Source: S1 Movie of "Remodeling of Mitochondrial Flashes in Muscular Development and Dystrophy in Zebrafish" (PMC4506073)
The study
The authors image mitochondria in skeletal muscle of living transgenic zebrafish between 2 and 14 days post fertilization (dpf), and in a dystrophin-knockdown model of muscular dystrophy, to ask how mitochondrial form and activity relate to muscle development and disease.

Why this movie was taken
It is part of the basic description of normal muscle at the earliest stage at which activity was measured. It shows red skeletal muscle in a Tg(β-actin:mt-cpYFP) embryo at 2 dpf, with no knockdown or drug treatment indicated, embedded in agarose with tricaine. Green is cpYFP targeted to mitochondria; its fluorescence is sensitive to superoxide and pH. The paper alternates 405 and 488 nm excitation; this single panel probably shows the 488 nm signal, but the file does not say so. Confocal, 40x oil objective, room temperature, 100 frames at 1.57 s per frame, about 157 s in total. Scale bar 10 µm. No clock is printed.

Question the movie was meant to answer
Does the mitochondrial cpYFP signal in red muscle at 2 dpf change over time, and if so where, how much and with what time course?

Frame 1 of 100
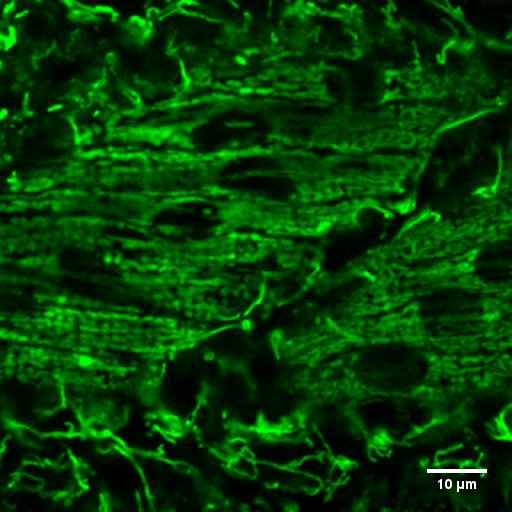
Slow (red) muscle fibres, which power sustained swimming by oxidative metabolism, run lengthwise through this 2 dpf embryo and end at an oblique dark cleft, probably the myoseptum, where fibres of neighbouring somites anchor. Their mitochondria already lie in long parallel rows, presumably squeezed between myofibrils, where they supply ATP to the contractile apparatus; in places the rows have a fine cross-banded texture that suggests sarcomere-level order. Oval areas free of mitochondria are probably nuclei. Because the β-actin promoter is active in most tissues, the cells flanking the muscle are labelled too: their sparse, curved and branching mitochondria lack this alignment, so they are probably skin or connective-tissue cells. Slender, bright mitochondria along the cleft may also belong to non-muscle cells.

Matrix cpYFP brightens with superoxide or alkalinization. In other cells, single mitochondria produce brief "mitoflashes" lasting roughly ten to tens of seconds, linked to respiration; the recording can test whether these fibres do so while tricaine suppresses nerve-driven contraction.

For now the fibres show a moderate, uneven baseline. Brighter mitochondria could hold more sensor, be packed more densely or sit better in focus, so one frame cannot identify a flash; only a rise and fall in the same mitochondrion would.

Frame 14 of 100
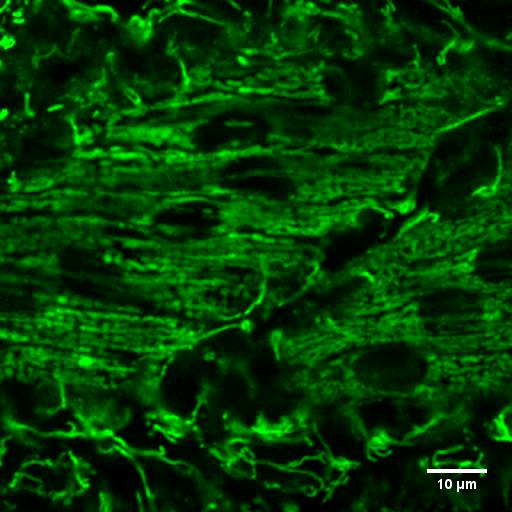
Two groups of mitochondria fire small probable mitoflashes within these 20 s, while most muscle rows hold a steady baseline. In a fibre well away from the cleft, a group about 5 µm long starts to brighten at about 13 s, peaks near 14 s about 30% above baseline, and is back by about 19 s. Some 13 µm away, a group about 7 µm long beside a probable nucleus jumps by about 30% within one frame at about 16 s and also recovers by about 19 s. Rows around each group do not brighten, so a general change in focus or laser power is unlikely. The two are close in time, but the movie cannot say whether they share a trigger. Both are brief and modest, like mitoflashes in muscle of living adult mice, which rise about 31% and last about 8 s at half height (PMC4589561).

The bright patch beside another probable nucleus shows no such rise and fall, so it more likely reflects dense or well-focused mitochondria.

An apparent ring of mitochondria about 4 µm across near the probable myoseptum exists in the first frame only, inside a sharp-edged rectangle while the tissue around it is unchanged; it is a fault in the file and says nothing about remodelling. Outside the muscle, one cluster of mitochondria really does rearrange, consistent with freer movement where myofibrils do not confine them.

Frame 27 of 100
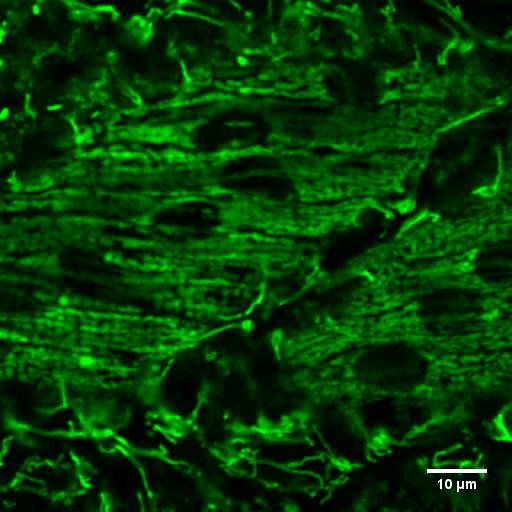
One fibre now shows a larger probable mitoflash, a brief burst in the mitochondrial matrix, at its end near the probable myoseptum. Mitochondria there are at baseline at about 27 s. A compact spot beside the cleft brightens first, at about 28 s, and by 31–33 s the raised stretch has extended along the fibre to about 10 µm, on average about 35% above baseline. It is fading at 34 s and back to baseline by about 38 s. Surrounding rows and nuclei neither brighten nor move, so a focus shift is unlikely. The stepwise growth over about 3 s suggests that several coupled mitochondria joined in rather than the whole fibre. In cultured cells, flashes also spread between touching mitochondria, probably through electrical coupling (PMC3981180). Probably respiration surged here briefly, raising superoxide, matrix pH or both; this signal alone cannot separate them. It happened under tricaine, so nerve-driven contraction was probably not needed.

A short row in another fibre also steps up by about a quarter near 24 s, but it settles slowly, so it is a less certain flash. The patch beside the nucleus stays steady. Outside the muscle, the bright mitochondrial cluster breaks into rounded spots and then fades from about 28 s; fragmentation with loss of signal, or a moving cell leaving the optical section, could explain this.

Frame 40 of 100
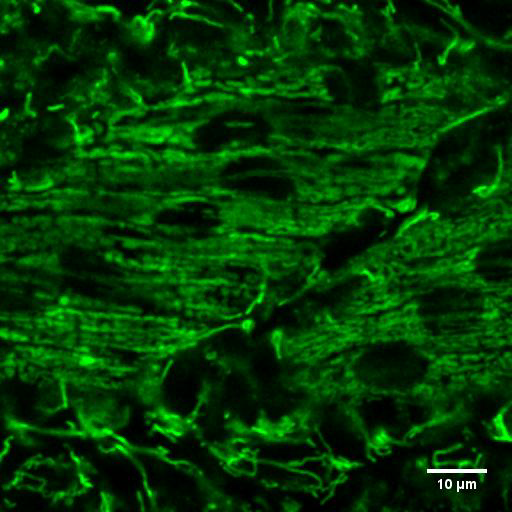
A second, much larger probable mitoflash occurs in another fibre's end next to the probable myoseptum. Mitochondria there are at baseline until about 49 s and step up together at about 50 s. They climb until about 58 s, when those raised are about 50% brighter on average and those nearest the cleft about twice as bright. At its peak the main raised area is about 20 µm long and fills the width of the fibre, and a smaller patch flanks the nucleus of the same fibre, up to about 30 µm from the cleft. By 61 s most have dropped to their earlier level or slightly below it, though the rows nearest the cleft are still raised. The fibres above and below, and the patch beside another nucleus, do not rise with it, so this is not a general change in focus or laser power.

So many mitochondria starting within one frame suggests that they are electrically or physically coupled, or share a local trigger such as calcium; the movie cannot say which. Clusters flashing as one unit are known in mouse muscle fibres, but those reported reach only about 18 µm² in one section (PMC2946926), against about 80 µm² or more here. The fine texture also becomes coarser as the signal rises, with thicker streaks and rounded spots. Mitochondria in other cells can change shape during flashes, so brief swelling is possible, but a slight local shift or the brightness itself could produce the same look.

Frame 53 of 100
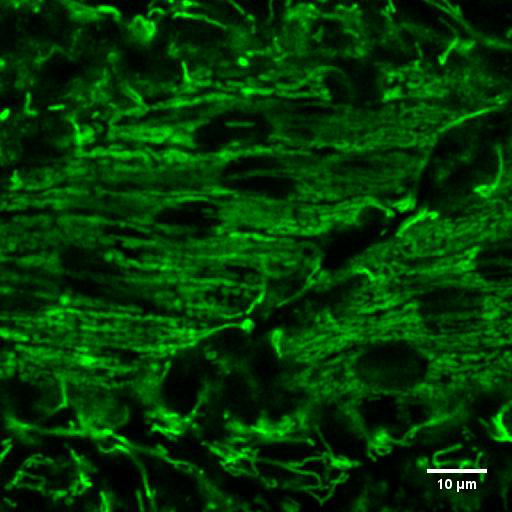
The fibre end that flashed does not simply recover: its mitochondria fall past their earlier level and stay dim. The rows nearest the probable myoseptum are the last to fade, near 64 s. By about 69 s most of the fibre end is 20–25% dimmer than before the flash, and it stays there through 82 s. The same fibre also loses about 10% beyond its nucleus, where no clear rise was seen, while the fibre across the cleft stays level and the neighbours change by only a few per cent. Raised signal therefore lasted about 11–14 s, with a rise of 8 s and a faster fall. A change confined to one fibre argues against general bleaching or a laser change. Probably the matrix ended up more acidic, or with less superoxide, than before. In mouse muscle, some flash-linked depolarizations did not recover during the recording (PMC2946926), which would fit, but loss of sensor or a slight depth change within this fibre cannot be excluded. The coarse streaks give way to a faint, fine meshwork, which may partly reflect the dimmer signal.

Smaller flashes continue. A group about 3 µm across at the tip of a nucleus rises by roughly half near 69 s and is gone by about 75 s. Near 80 s a group about 10 µm long, in the fibre of the large flash but beyond its nucleus, jumps by over a quarter and starts to fade. At the edge of the field one row nearly doubles between 74 and 82 s without yet falling. The bright patch beside another nucleus shows no flash, only a slow dimming of several per cent.

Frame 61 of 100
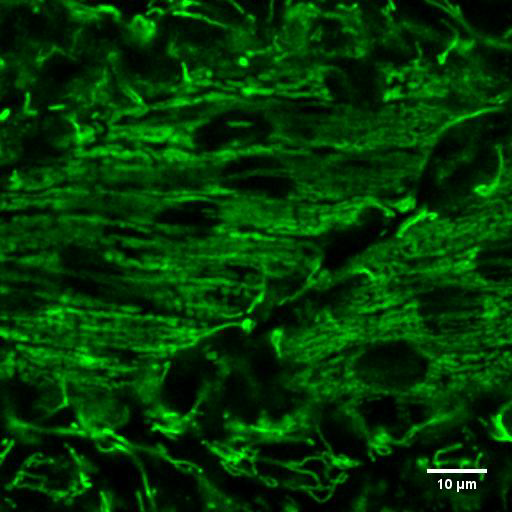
The muscle fibres start no new transient flash from about 82 to 94 s. The group that jumped near 80 s, in the fibre of the large flash, returns to its earlier level by about 86 s, completing another rise of a few seconds. The fibre end that produced the large flash remains about 30% below its level before that event, more than 30 s after its peak, so the change in its matrix is lasting on this time scale. It has neither flashed again nor spread brightness to its neighbours. Whether those mitochondria are temporarily unable to fire, or simply have not been triggered, cannot be told from this pause. The row at the edge of the field stays well above its earlier level and fades only slowly, so matrix changes here range from seconds to far longer.

A rod-like mitochondrion about 4–5 µm long, lying alone within the outline of one probable nucleus, keeps its place and roughly its length, but its crest brightens by about a fifth near 85 s and stays so. That could be a sustained matrix change in a single organelle, or a slight focus change. The rows between the myofibrils also stay in place, whereas thin, curved mitochondria in the cells outside the muscle shift slightly, again consistent with looser confinement there.

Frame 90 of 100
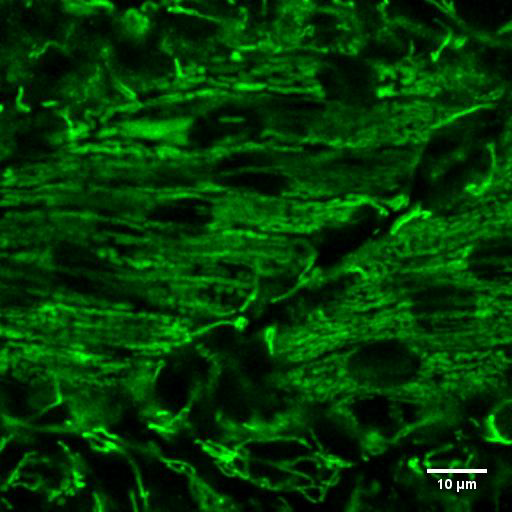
Mitochondria beside a nucleus have entered a sustained bright state by about 140 s, rather than a flash at a fibre end. They abut the nucleus that holds the lone rod-like mitochondrion. Between 121 and 124 s, while the tissue is still, this block roughly 11 µm long and 4 µm wide begins to brighten; by about 126 s it is about 15% above its level before the rise, and by 134–140 s the part next to the nucleus is up almost 30% and looks nearly uniform. The block as a whole only regains the brightness it had at the start, but the part by the nucleus exceeds it. Onset in still tissue, without a similar rise in neighbouring rows, favours a real change in matrix superoxide, pH or both. The lost texture could reflect swelling or simply gaps filled by brighter signal.

One more brief flash precedes it: a spot about 4 µm across in another fibre is about 50% brighter at about 97 s and gone by about 105 s. The large-flash fibre end stays about 30% or more below its earlier level; the apparent bright flashes at about 104 and 138 s are earlier frames repeated in the file.

The tissue also jerks by about 1.5 µm along the fibres at about 127 s, with smaller displacements near 133 and 139 s, probably twitches that tricaine did not fully suppress. The first jerk follows the start of the perinuclear brightening and so did not trigger it, but depth changes after it could contribute to the later uniform look.

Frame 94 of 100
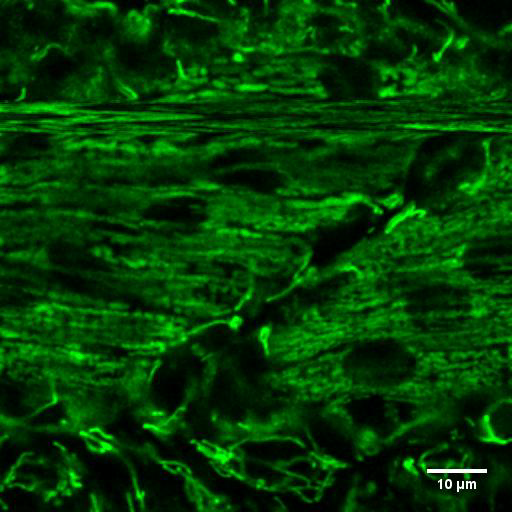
The tissue makes another sudden, brief movement at about 146 s, the latest in the series that began at about 127 s, so repeated weak muscle twitches that tricaine did not fully suppress are likely. Because the laser scans line by line, the band of stretched mitochondria marks when the tissue moved rather than one contracting fibre. If the lines fill the 1.57 s frame, the movement lasted roughly 0.1 s. Tissue scanned before it is almost in place, whereas fibres, nuclei and myoseptum scanned afterwards sit about 1 µm to one side, which favours real displacement over a scanning glitch. A passive jerk of the embryo, or contraction outside the field, could look the same.

The mitochondria beside the nucleus are still bright at about 144 s, roughly 20 s after they began to rise, but have started to fade, losing about a quarter to a third of their gain since 141 s. This is already far longer than the flashes seen earlier, which lasted seconds. Their rise began before both this movement and the first jerk, so neither can have triggered it, and mitochondria elsewhere show no new rise yet.

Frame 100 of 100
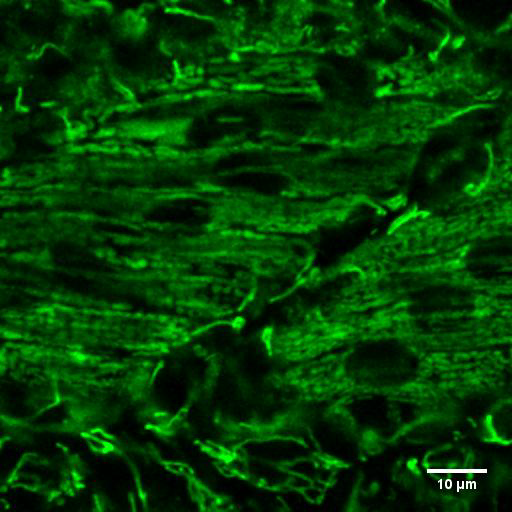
The muscle settles at once after the jerk: by about 148 s fibres, nuclei and myoseptum lie within about 1 µm of their earlier positions, and they creep back only slightly afterwards. The rod-like mitochondrion reappears intact, so the stretched look came from tissue moving during the scan, not from deformed mitochondria.

The mitochondria beside its nucleus remain bright and nearly uniform to the end at about 155 s, but the part next to the nucleus has slowly lost some 40–50% of its rise. The raised state has lasted more than 30 s, against seconds for the flashes seen in other fibres, so I would call it a prolonged change in matrix superoxide or pH rather than a typical mitoflash. Its start in still tissue supports a real event, but a denser layer of mitochondria brought in by the jerks could help keep it bright, and full recovery is not seen.

No new flash follows the movement within 8 s, so it did not trigger an obvious response. The fibre end that produced the large flash is still about a third dimmer than before it. Overall, the movie shows several brief local rises lasting seconds, one large event that left its fibre dimmer, and slower rises that outlast the recording, against a mostly steady background.

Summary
Slow muscle fibres depend on oxidative metabolism, and at 2 dpf their mitochondria already form lengthwise rows, presumably squeezed between myofibrils. In the flanking cells, probably skin or connective tissue, mitochondria branch, curve and shift more freely. Matrix cpYFP is read here as superoxide, alkalinization or both; other work holds that it reports pH only (PMC5331265).

Most rows held a fairly steady baseline, with small groups brightening abruptly and fading within seconds. Clear transient rises began near 13, 16, 28, 50, 69, 80 and 97 s, and were probably mitoflashes. The largest, at 50–61 s, raised some 80 µm² at one fibre end beside the probable myoseptum. It did not simply recover: that fibre end fell 20–25% below its earlier level by about 70 s and was about a third dimmer at the end, and the same fibre dimmed by about 10% beyond its nucleus. Mitochondria beside another nucleus brightened from about 122–124 s and were still raised, though fading, at the end. Small jerks of the tissue from about 127 s, perhaps residual twitches, produced no obvious new flash.

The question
Yes, the signal changes, locally and intermittently rather than across the muscle. Seven clear transients covered about 3 to 80 µm², rose by about 30–50% on average within the active area, and lasted about 3–9 s at half height. Two were at fibre ends by the cleft: one about 10 µm long, raised for about 9 s (frames 19–24), and one about 20 µm long, with an 8 s rise and a faster fall (frames 33–42) that doubled the signal nearest the cleft and then undershot. The others were beside nuclei or along rows farther away (frames 9–12, 11–12, 44–47, 52–54 and 63–66). Amplitude and duration resemble mitoflashes in muscle of living adult mice, about 31% and 8 s (PMC4589561). Slower rises also occurred: an edge-of-field row nearly doubled at frames 48–53 and stayed raised, and the perinuclear block rose by about 15% from frame 80, almost 30% next to the nucleus.

The answer is clear for occurrence, place and time course, and approximate for amount, because the values come from a compressed display movie. Frames 62, 67, 79 and 89 are exact repeats of frames 19, 23, 30 and 35 and must be left out, or earlier flashes would be counted twice. One field cannot give a reliable flash rate, depth changes with the jerks weaken the late event, and one channel cannot separate superoxide from pH.

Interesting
1. Mitochondria in several rows rose within one frame at one fibre end, whereas the flash at 28 s grew along its fibre over about 3 s. They could be electrically coupled, physically continuous, or share a calcium trigger. I am fairly sure of the events but unsure of the cause. Faster imaging with membrane-potential or calcium sensors would test this, and photoactivating matrix GFP in one row would reveal continuity.

2. The large flash left its whole fibre dimmer, and most smaller flashes also settled somewhat below their surroundings. Lasting acidification or depolarization is possible; sensor loss or a slight depth change is not excluded. The 405 nm signal, a membrane-potential dye and a z-stack would decide.

3. Mitochondria beside a nucleus stayed bright for more than 30 s. Perinuclear mitochondria may hold a longer matrix state than those at fibre ends, although the jerks changed the optical section during it. A z-stack time series with a pH- and superoxide-insensitive matrix marker, the 405 nm signal and a separate pH sensor would help decide.

4. A rod-like mitochondrion 4–5 µm long kept its place within one probable nuclear outline and brightened by about a fifth near 85 s. It probably lies in a groove or fold of the nuclear surface, or just above it. Nuclear-envelope labelling with z-stacks, or correlative electron microscopy, would resolve it.

